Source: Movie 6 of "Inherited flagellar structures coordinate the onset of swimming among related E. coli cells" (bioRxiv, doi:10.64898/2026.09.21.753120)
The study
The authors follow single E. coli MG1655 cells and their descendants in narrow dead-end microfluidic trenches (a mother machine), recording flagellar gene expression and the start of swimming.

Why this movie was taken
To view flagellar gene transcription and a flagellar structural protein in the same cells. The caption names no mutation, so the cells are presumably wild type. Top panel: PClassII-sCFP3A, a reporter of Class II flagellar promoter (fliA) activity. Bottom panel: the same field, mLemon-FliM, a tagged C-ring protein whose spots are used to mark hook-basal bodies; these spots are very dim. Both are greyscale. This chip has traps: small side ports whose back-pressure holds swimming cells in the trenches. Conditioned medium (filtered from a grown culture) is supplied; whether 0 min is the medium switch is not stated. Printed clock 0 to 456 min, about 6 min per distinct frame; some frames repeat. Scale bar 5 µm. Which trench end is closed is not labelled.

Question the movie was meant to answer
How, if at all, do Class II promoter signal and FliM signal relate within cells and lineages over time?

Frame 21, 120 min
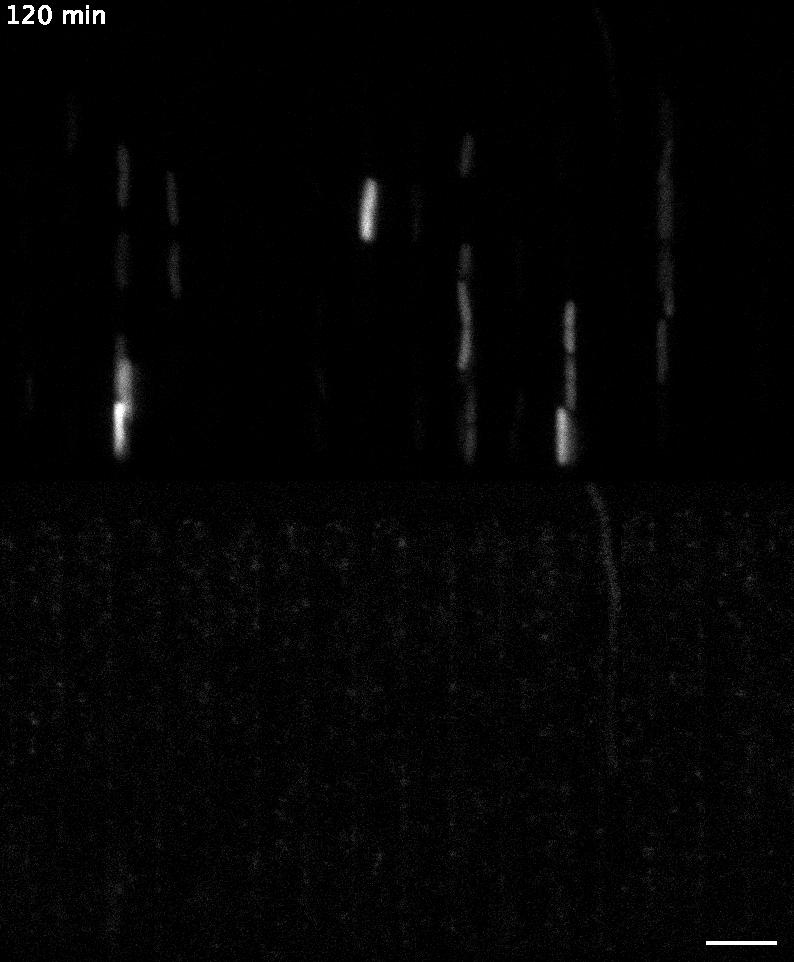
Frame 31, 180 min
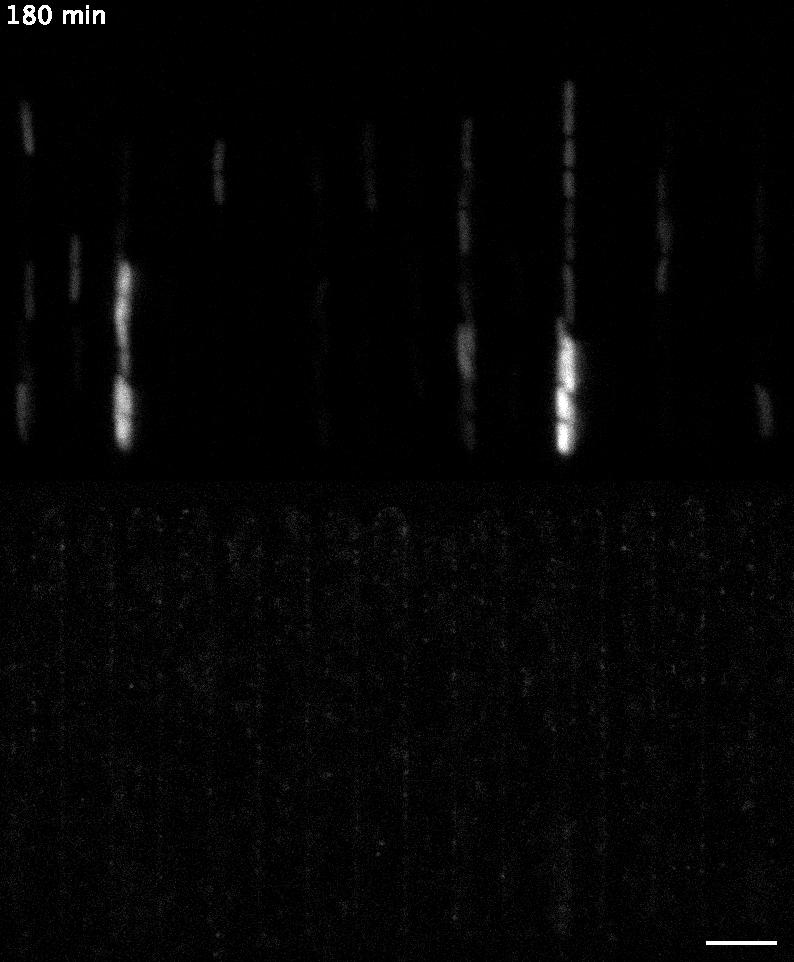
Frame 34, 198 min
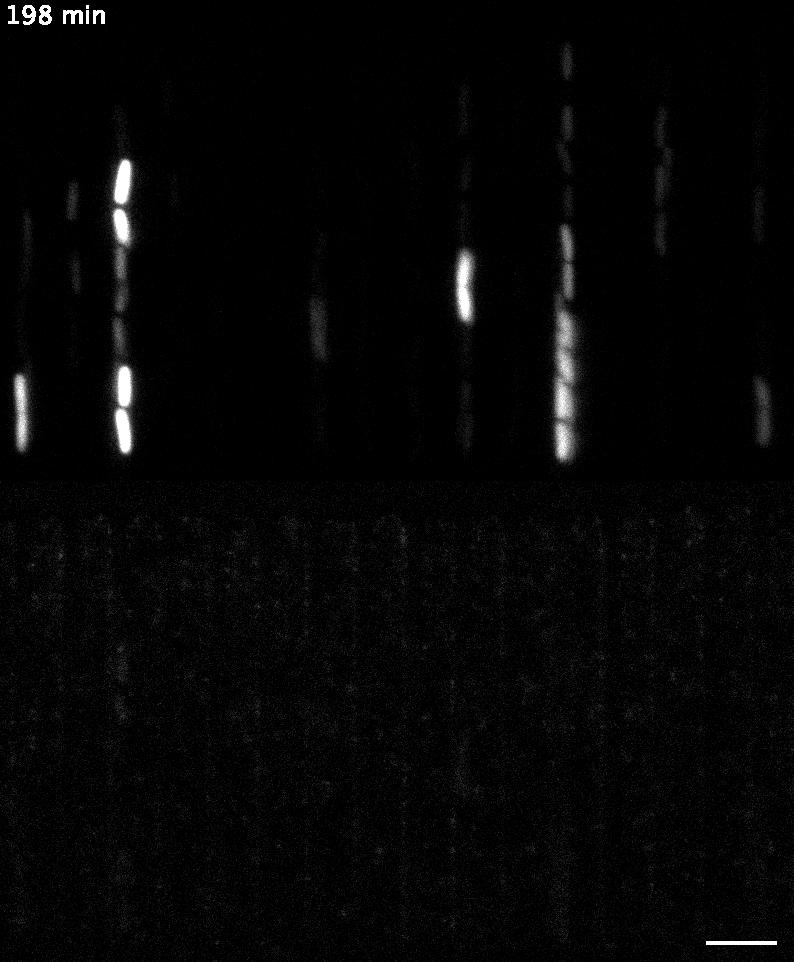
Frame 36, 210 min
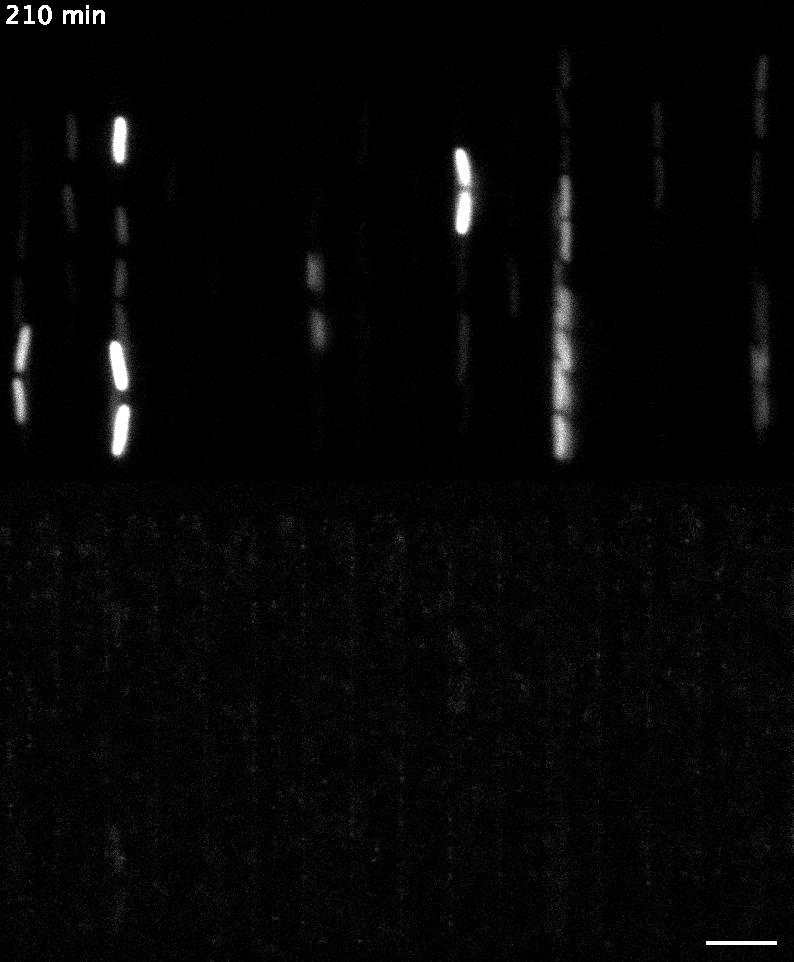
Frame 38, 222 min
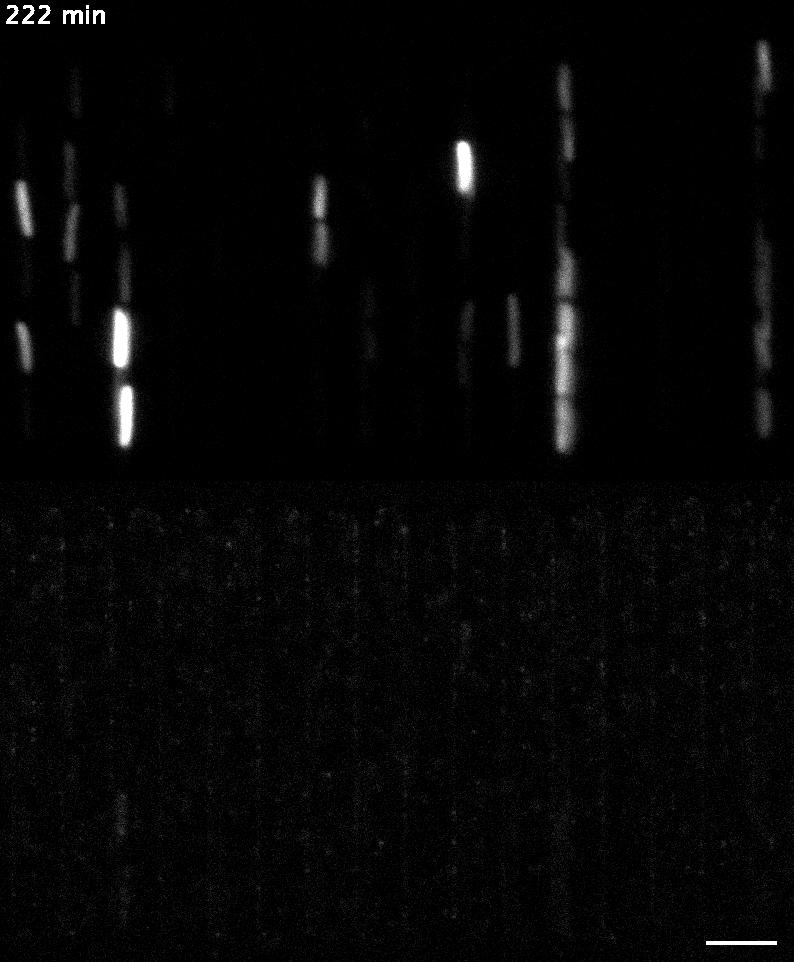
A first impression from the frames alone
Class II expression may come in two modes: an explosive burst that brings FliM, and a long moderate state that brings little. Seen: these cells go from barely visible to clipped PClassII-sCFP3A in about 12-30 min, and each gains mLemon-FliM signal. The packed columns keep moderate CFP through several divisions with at most FliM haze. Established knowledge: the fliA promoter responds to FlhDC and also partly to FliA itself, and FliA is freed when completed hook-basal bodies export FlgM. Inference: the final steep CFP rise may include this feedback, so it could mark passage of the assembly checkpoint as well as an FlhDC burst. Weak points are clipping, focus, and the split lineage and column sisters, which burst from an already lit state.

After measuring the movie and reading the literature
Fast flagellar bursts are one end of a continuum
Four of four named E. coli cells do switch on flagellar genes within minutes and gain the motor protein FliM, but 121 measured pulses show no gap between fast and slow ones, and the authors already report that faster pulses bring FliM faster.

A bacterium that is about to swim must first build the base of its flagellum. The first reader saw four dark cells flare in the Class II reporter and gain FliM, while packed columns glowed moderately with little FliM, and proposed two modes, the explosive one perhaps involving FliA released when the base is complete.

The decisive tests of cause cannot be run here. No movie has a Class II reporter blind to FliA, and my tracing of the delta-flgM movie failed. Mechanism stays untested.

The flares are real in four of four cases. They climb from near background to clipping in about 12-24 minutes, and FliM signal rises from zero to clearly above background. Higher values are approximate, because clipped pixels were rebuilt from cell edges. FliM was measured as summed signal; basal bodies were not counted.

The two modes were not found. In 121 pulses over all 106 frames, peak synthesis rates spread without a clear gap (p=0.95 for more than one mode; a control with modes eight-fold apart was detected). Evidence on the other side is a borderline result for single links (p=0.07) and a mixture fit that prefers two or three components. Closer modes are not excluded. Movie 4 shows a similarly gapless list of 309 pulses, not formally tested. FliM gain rises in seven of seven rate bins, though the link-level correlation is modest, 0.36. Movie 7 repeats the graded CFP-FliM relation.

FliA feedback probably does not start the rise: Class II came first in seven of eight Movie 4 mother cells, and with Class III in one. But synthesis grew during two of the four flares, and pulses linked to Class III ran faster than the average of 74 without it, so feedback contributing to steepness is not excluded. It might act late. In six mothers already lit at Class III onset, Class II synthesis rose in four and fell in two, while matched points without Class III had largely stopped. Four of six is a hint only.

The paper already reports the main point. It says rapid activation gives a burst of FliM foci and slow activation a gradual build-up, with groups made by sorting lineages, and plots rate against rate as a continuous scatter. It also proposes FliA amplification as assembly proceeds, and its reporter keeps the FliA site. No independent paper was opened. What remains is a confirmed observation, no support for discrete modes, and one small unproven hint.

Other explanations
1) Two discrete modes. For: dark-to-clipped cells; BIC prefers 2-3 components; link-level p=0.07. Against: pulse p=0.95; intermediate pulses in trenches x=25, 74, 518 and 419. About 15%.
2) FliA feedback launches the steep rise. For: the reporter keeps the FliA site; gains grow during 2 of 4 flares; Class III-linked mother pulses run faster than the mean of 74 without it; x=547 rises together with Class III. Against: Class II first in 7 of 8 mothers. About 10%.
3) FliA feedback renews Class II after the checkpoint. Of 6 Movie 4 mothers already lit at Class III onset, 4 rose in synthesis (5.7 to 11.2, 5.3 to 10.3, 6.2 to 9.3, 9.5 to 14.0) and 2 fell (16.9 to 5.7, 11.3 to 8.6). Matched points without Class III fell to means of 0.9-3.2; constitutive signal ratio 0.91-1.05. Against: 4 of 6 is not distinguishable from chance; traces wobble; one riser (x=495) had earlier bumps of similar size; two events have only 5 and 2 matched points; controls are selected for no Class III; a new upstream pulse would look the same. About 30%, compatible with the best explanation.
4) CFP bleed-through makes the FliM rise. For: FliM rises with CFP without visible lag and the relation is similar in Movie 7. Against: FliM/CFP ratio varies about 0.006-0.028, and FliM differs with rate at similar CFP. No single-colour control. About 15% as main cause.
5) Display clipping exaggerates the jump. True for looks, but a 4-6 fold or larger rise lies in unclipped frames of all four.

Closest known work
Nearest paper opened: the source preprint 10.64898/2026.09.21.753120. Same: fast and slow Class II rises, FliM gain following rate, FliA feedback as a reading. Left as new: only the gap test against two modes, and an unproven hint (4 of 6 cells) of renewed Class II synthesis at Class III onset.
No independent paper was opened, so prior print beyond the source is not excluded. PMC13716390 (eLife 2026, single-cell E. coli flagellar activity and growth cost): opening lines only; shares stochastic flagellar expression, differs in asking about growth. PMC4183435 (FlhDC/FliA regulon): opening lines only; same cascade, population data. Sassi et al., PNAS 2020 (stochastic pulses without feedback): seen only in the source's reference list, a lead.

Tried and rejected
Tracer lines through Movie 4 kymographs gave Class II synthesis 1.5 before and 3.2 after Class III onset (64 of 95 rose), and similar steepness with and without Class III (peaks 4.99 and 5.27). Both rejected: tracers cross from dark into bright neighbours, shown by Class III 'onsets' up to 24 frames before Class II. Replaced by mother-cell windows.
The first mother list had 18 Class III events, including slow drifts in trenches 320 and 635 and rises with almost no Class II in 285 and 460. A stricter rule left 11, of which 6 were lit. Class III rises without Class II (285) do not fit the cascade and are unexplained.
Movie 9: growth fit hit its bound and no tracks resulted.
Foci were not counted in Movie 6: fixed background spots rival cell spots, so FliM here means summed signal, not basal-body number.
My first draft said 74 Class III-off pulses were 'equally steep' and that three of four flares were linear; rechecking checks did not support either, and both are narrowed.
The Movie 4 clock steps about 1 min per frame, but fitted growth of 0.05 per frame fits a 3-min interval, so its times are in frames.

